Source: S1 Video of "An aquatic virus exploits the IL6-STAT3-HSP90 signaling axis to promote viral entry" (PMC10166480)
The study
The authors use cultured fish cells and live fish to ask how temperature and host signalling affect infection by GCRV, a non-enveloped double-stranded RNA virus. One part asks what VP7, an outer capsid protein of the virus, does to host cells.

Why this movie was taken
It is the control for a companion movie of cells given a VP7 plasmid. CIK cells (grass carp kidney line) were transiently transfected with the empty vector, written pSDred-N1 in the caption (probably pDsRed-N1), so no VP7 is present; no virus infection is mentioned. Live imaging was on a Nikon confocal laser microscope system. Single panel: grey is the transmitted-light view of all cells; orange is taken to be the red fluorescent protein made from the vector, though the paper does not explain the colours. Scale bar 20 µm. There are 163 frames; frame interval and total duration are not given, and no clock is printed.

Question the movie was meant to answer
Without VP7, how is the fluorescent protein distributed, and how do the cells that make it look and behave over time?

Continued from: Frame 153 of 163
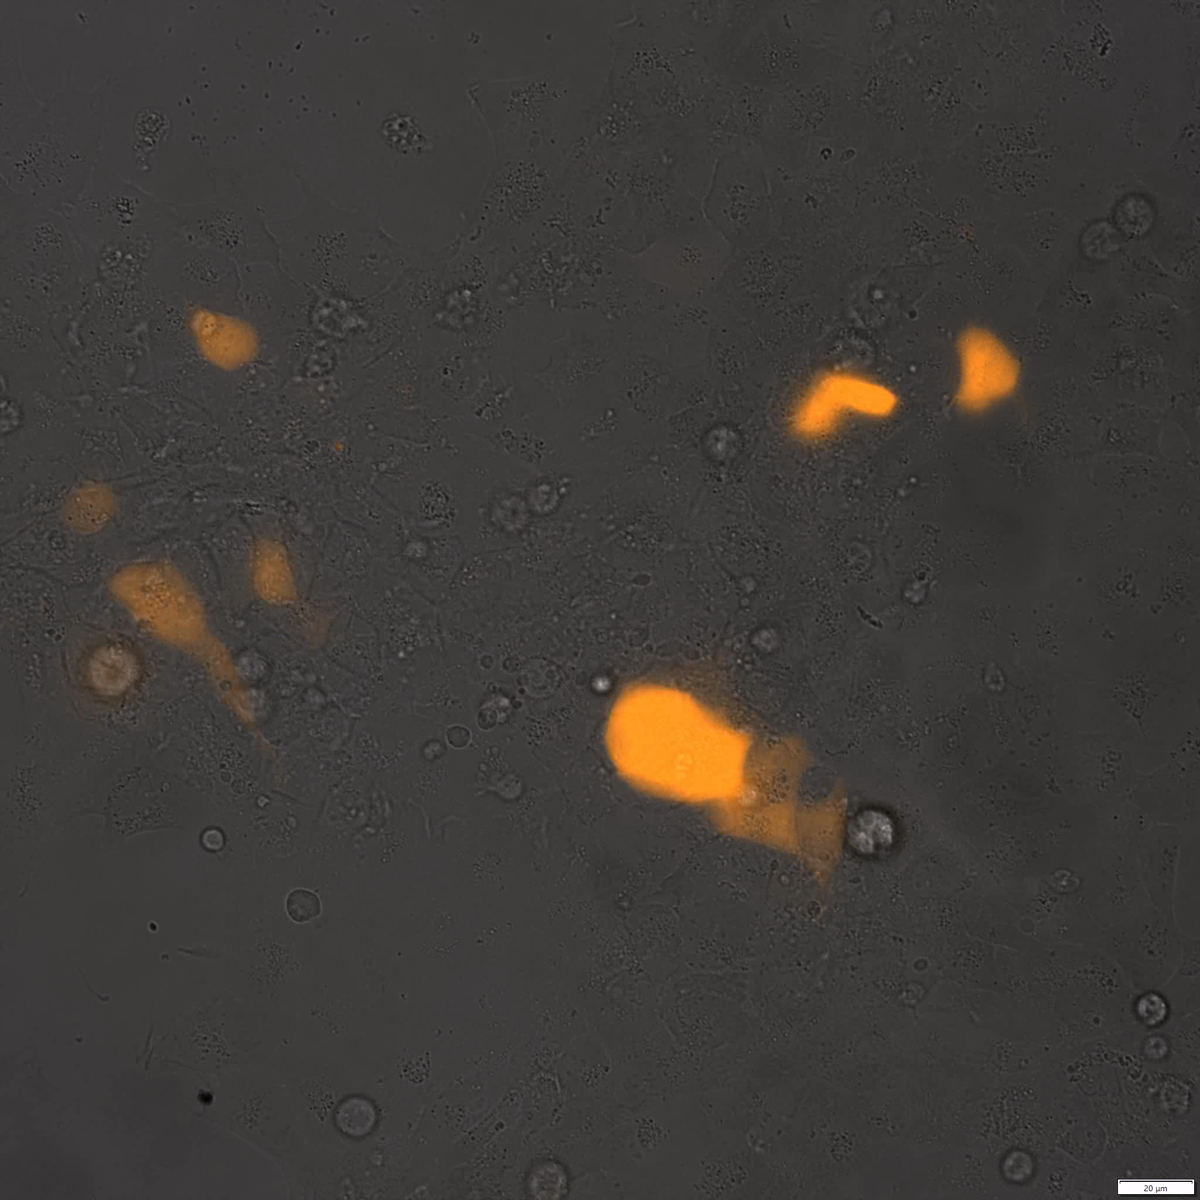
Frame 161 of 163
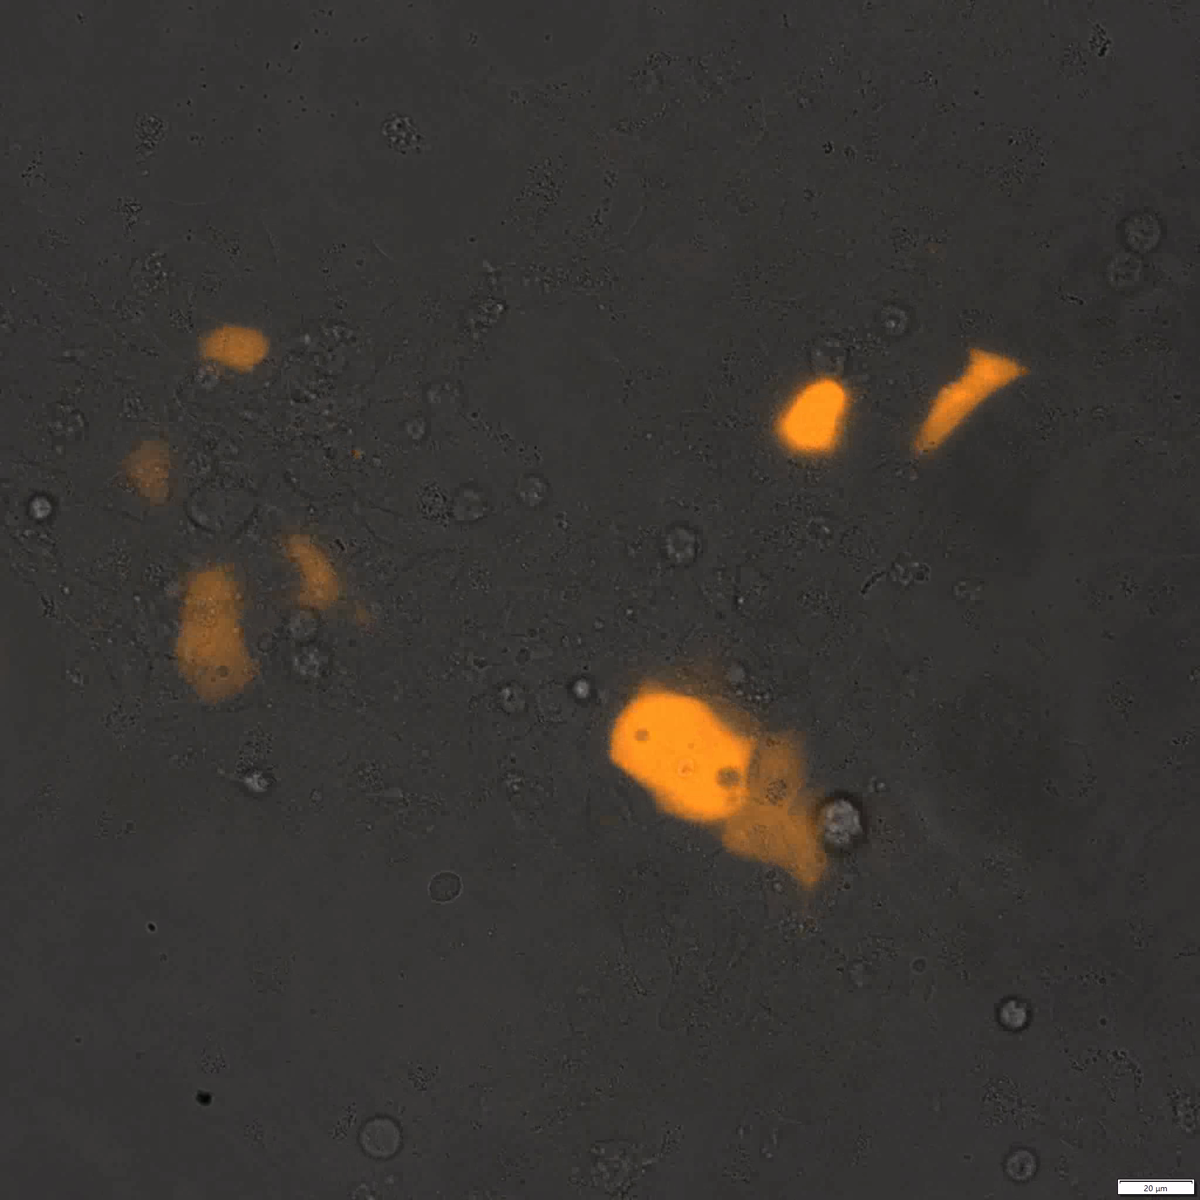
The central CIK cell gains two new DsRed-free spots, about 3 and 6 µm across, while keeping its signal, so it is probably intact. The larger appears within a frame, exactly where a small bright body had been lying at the border with its faint neighbours; the smaller appears at the opposite margin next to another round body, which later lies outside the cell. Since the earlier spot also replaced a round body, uptake of such bodies or indentation by them now seems more likely than a chance vacuole.

The right-hand pair stays apart and bright. The left member shifts its body about 7 µm into the new arm and withdraws the end that had faced its partner, briefly leaving a thin strand, probably a retraction fibre. So the arm was a leading protrusion or a region under pull, not a passing blur. Its partner stretches into a long, narrow shape, by protrusion or by tension on a remaining adhesion.

At the left, the tailed cell shortens as its body moves 10 to 15 µm in the tail's direction, so this may have been a leading process. Small labelled neighbours shift the same way sideways, however, so collective migration or sheet contraction could also explain it. The faint round cell at the margin loses its signal in a single frame and leaves a granular remnant in place, so lysis fits best.

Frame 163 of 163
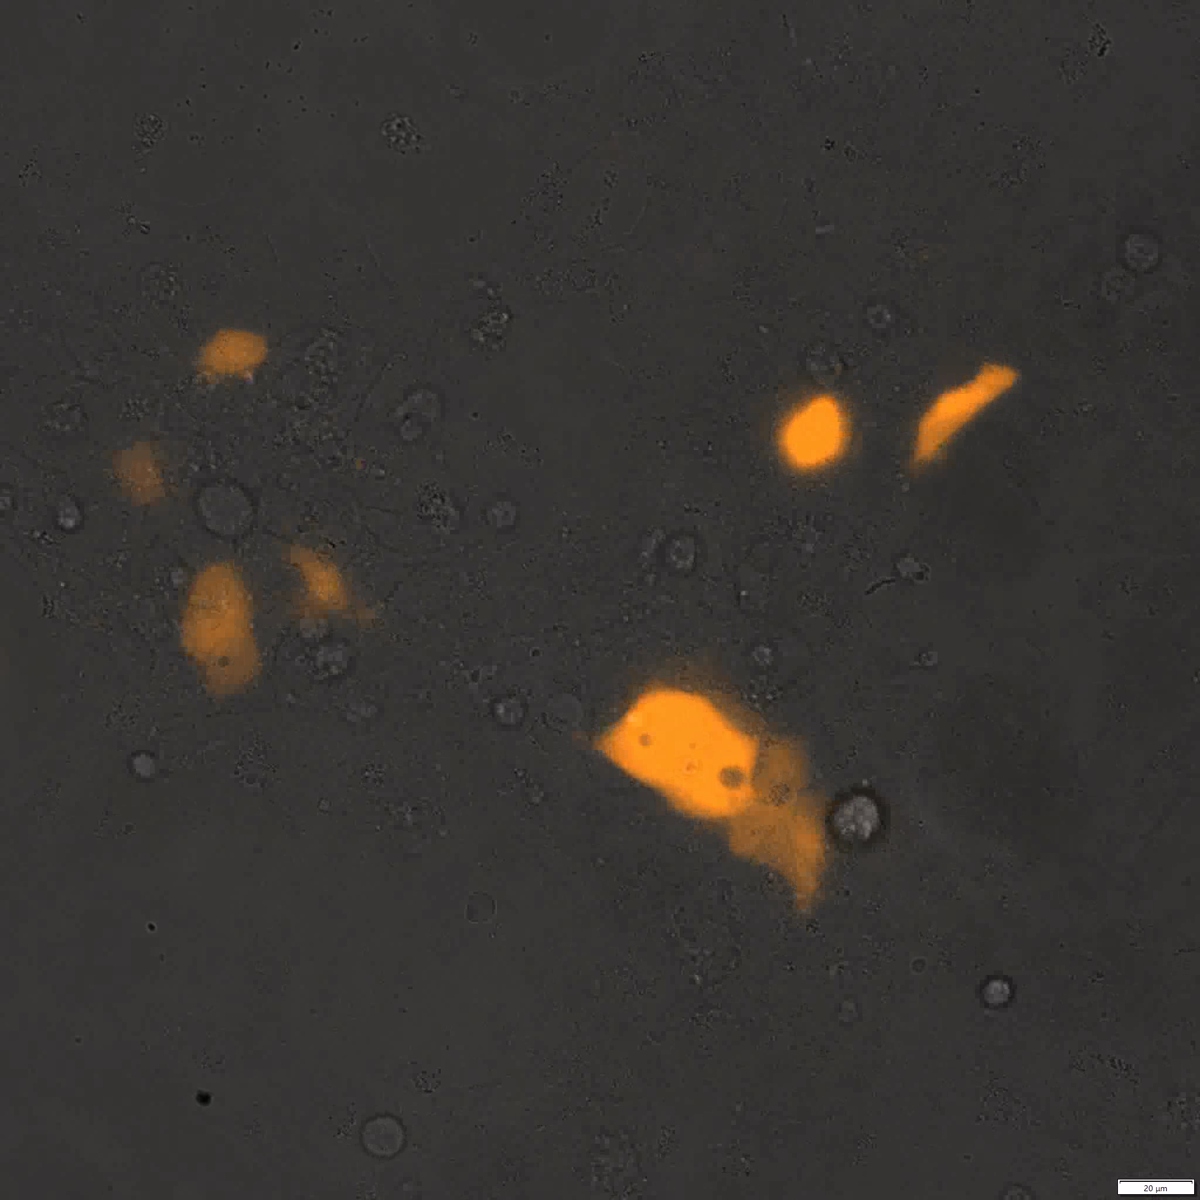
The central CIK cell turns its rounded free margin into a pointed corner with a faint, short extension, probably by local protrusion or by tension on a remaining adhesion. Its two DsRed-free spots stay in place while the small body outside shifts onto the cell's edge. That weakens my idea that this body indented the cell to make the smaller spot, and favours a vacuole or internalised material. A faint neighbour sharpens its tip as the large unlabelled round cell moves a few micrometres away.

In the right-hand pair, one cell rounds slightly and the other loses its flared end, becoming a slim spindle; both stay bright and separate. The labelled cells at the left change little.

Without VP7, then, DsRed remains largely diffuse, with no persistent puncta obvious. Some expressing cells survive and keep remodelling, but many rounded and lost signal earlier, so this control carries substantial background stress or death, cause unresolved.

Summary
CIK cells that took up the empty vector make DsRed, which must mature before it glows and is lost if the cell bursts or leaves. Times are frame numbers because no interval is given. At frame 1 a nearly continuous sheet shows no clear reporter, and a few cells glow by frame 15. Between frames 15 and 32, two bright cells contract, round up and loosen, probably through actomyosin tension and weakening adhesion. Spread cells keep accumulating diffuse protein through frame 74, while several rounded ones become granular remnants. Between frames 74 and 114, rounding and loss recur: the lower-left cell balls up and then vanishes, and one of the left pair follows. Membrane rupture is likely but was not marked. The survivors stay bright. The central cell changes from a broad, concave outline to a polygon by frame 132, with little change in area, and remains in place to frame 163, while the right-hand pair slides, separates and changes shape. Unlabelled cells round too, and some break up, so reporter expression is not the only stress.

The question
Partly. Without VP7, DsRed fills the bodies of spread cells diffusely, with no persistent puncta obvious (frames 74, 132 and 163), although small aggregates or nuclear exclusion cannot be ruled out. In the companion VP7 movie the signal instead sits largely in compact bright clumps, so distribution is the clearest difference. Some control cells stay bright and remodel to the end, such as the central cell and right-hand pair. Others round up (from frame 17), and many rounded ones later lose signal (frames 40 to 114, and again at 154). The control is therefore not quiet: VP7 is not needed for rounding or apparent death. Many red fluorescent proteins are toxic at high expression (PMC2678115), but cause and rate stay unresolved here, because there is no death marker, time scale or untransfected control, few cells express, and focus and exposure vary. The brightest cells reach the top of the display range from about frame 100, so late accumulation cannot be read. Any VP7 effect on survival must exceed this background.

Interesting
1. Reporter loss after rounding usually ends abruptly, within one to three frames, often with a granular remnant: the lower-left sphere at frames 98 to 100, the left pair's ball at 109 to 111 and a margin cell at 153 to 154. A faint left-hand cell instead pales over about ten frames while still round (83 to 92). This could mean sudden lysis versus slow leakage. I am fairly sure of the difference, but not of its cause. A caspase reporter plus a membrane-impermeant dye, imaged in 3D, would separate them; mock-transfected and low-light controls would identify the stress.

2. A DsRed-free spot about 7 µm wide appears in the central cell at frame 106, shrinks to about 3 µm by frame 119 and is nearly gone by 132; two more are present by 161, and a left-hand cell also shows a small one at frame 163. The first spot and the larger late one each replaced a round body lying at the same place, so the cell may be engulfing debris of dead neighbours; indentation or vacuoles remain possible. The spots are clear, their nature uncertain. Fluid-phase dextran, membrane and lysosome dyes with z-stacks would tell.

3. Contraction is not always terminal. The left pair's remaining member rounds and regains corners, and the right-hand cells part while bright, the left one moving into an arm it has just put out. This suggests reversible tension and junction turnover, with moderate confidence. Myosin inhibition and labelled cadherin or focal adhesions would test it.

